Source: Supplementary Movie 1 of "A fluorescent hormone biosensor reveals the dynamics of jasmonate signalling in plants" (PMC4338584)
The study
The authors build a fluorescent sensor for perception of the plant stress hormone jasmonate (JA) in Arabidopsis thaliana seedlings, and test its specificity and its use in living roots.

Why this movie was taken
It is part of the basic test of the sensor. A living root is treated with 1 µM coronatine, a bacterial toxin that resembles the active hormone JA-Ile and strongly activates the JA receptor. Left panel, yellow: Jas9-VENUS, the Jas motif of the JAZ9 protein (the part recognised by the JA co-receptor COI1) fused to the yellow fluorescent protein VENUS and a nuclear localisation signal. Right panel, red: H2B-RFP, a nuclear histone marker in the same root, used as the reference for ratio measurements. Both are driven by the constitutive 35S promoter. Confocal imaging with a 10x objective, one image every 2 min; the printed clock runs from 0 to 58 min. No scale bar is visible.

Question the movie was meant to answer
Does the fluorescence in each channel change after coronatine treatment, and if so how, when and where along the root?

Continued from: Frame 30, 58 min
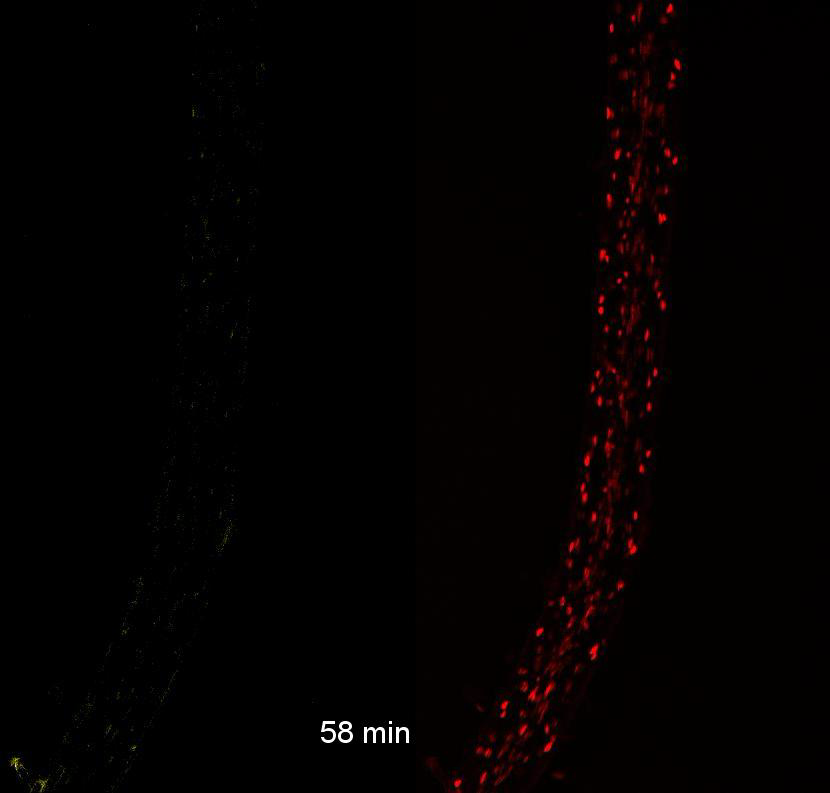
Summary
Each root cell makes Jas9-VENUS from the 35S promoter, so nuclear signal reflects synthesis against destruction. From other work, coronatine joins the Jas degron to COI1, sending the sensor to the proteasome (PMC9923215); H2B-RFP lacks the degron and serves as reference.

At 0 min, sensor fills nuclei along the visible root. The typical nucleus keeps about 75% at 2 min, half at 4 min, 30% at 6 min, an eighth at 10 min and 5% at 18 min. By 6 min even the bright flank nuclei have faded, while some slender nuclei, mostly toward the outer side of the bend, still hold compact signal. The cells then stay at this floor until 58 min, with a few faint nuclear specks and probable wall autofluorescence. H2B-RFP nuclei persist throughout, dimming by about 30% over the hour, with small changes in position and outline.

Rapid COI1-dependent degradation, later keeping pace with any continuing synthesis, is the likeliest cause. The movie shows sensor loss; it does not directly show COI1 binding, proteolysis or resynthesis.

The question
The movie clearly answers what changes and when, but only partly where and why. Jas9-VENUS is already falling at 2 min, halves in about 4 min, nears its floor by 18 min, and shows no visible recovery at 42 or 58 min. H2B-RFP falls far less. Its early dip is largest in sensor-rich nuclei, so slight spill of VENUS light into the reference channel is likely; the later decline could be bleaching or focus. Loss occurs along the whole visible segment without a wave from either end. Outer cells do not respond first: central nuclei clear at least as early, and the outer side of the bend lags by about a minute. Tissue layers are not resolved, and no root tip is visible. There is no mock-treated root. However, in the same study's wounding movie, at the same 2-min interval, sensor nuclei keep about 85% after 10 min, and in its isoxaben movie, imaged every minute, sensor shows no comparable loss for well over an hour. Bleaching is therefore unlikely to dominate here, unless illumination was much stronger.

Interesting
1. Cells clear sensor at different speeds: half-clearance takes about 3 to 5 min in the middle half of the nuclei and over 7 min in the slowest. Starting brightness explains little of this. Slow nuclei favour the outer side of the bend, so access to coronatine, viewing depth, COI1 level or 35S output could differ. The spread is fairly clear; its cause is not. Normalised single-nucleus decay rates in z-stacks with cell-type markers would test this.

2. Central nuclei, probably in the stele, lose sensor within minutes and not later than flank nuclei. If so, coronatine may cross the endodermis quickly even in differentiated root. I am moderately unsure, because layers overlap. Comparing barrier mutants such as *sgn3*, which lacks a sealed Casparian strip (PMC4164916), and roots with enhanced suberin, with wild type in optical sections would test it.

3. A faint sensor speck on the upper flank moves up the root with its H2B-RFP nucleus from about 18 to 40 min, flickers, then fades by 58 min. Equally bright or brighter H2B-RFP nuclei mostly show much less sensor signal, so bleed-through is unlikely. That cell could hold protected or newly made sensor; confidence is moderate that the signal is sensor, low as to why it persists. Cycloheximide should deplete newly made sensor, and proteasome inhibition should increase it.

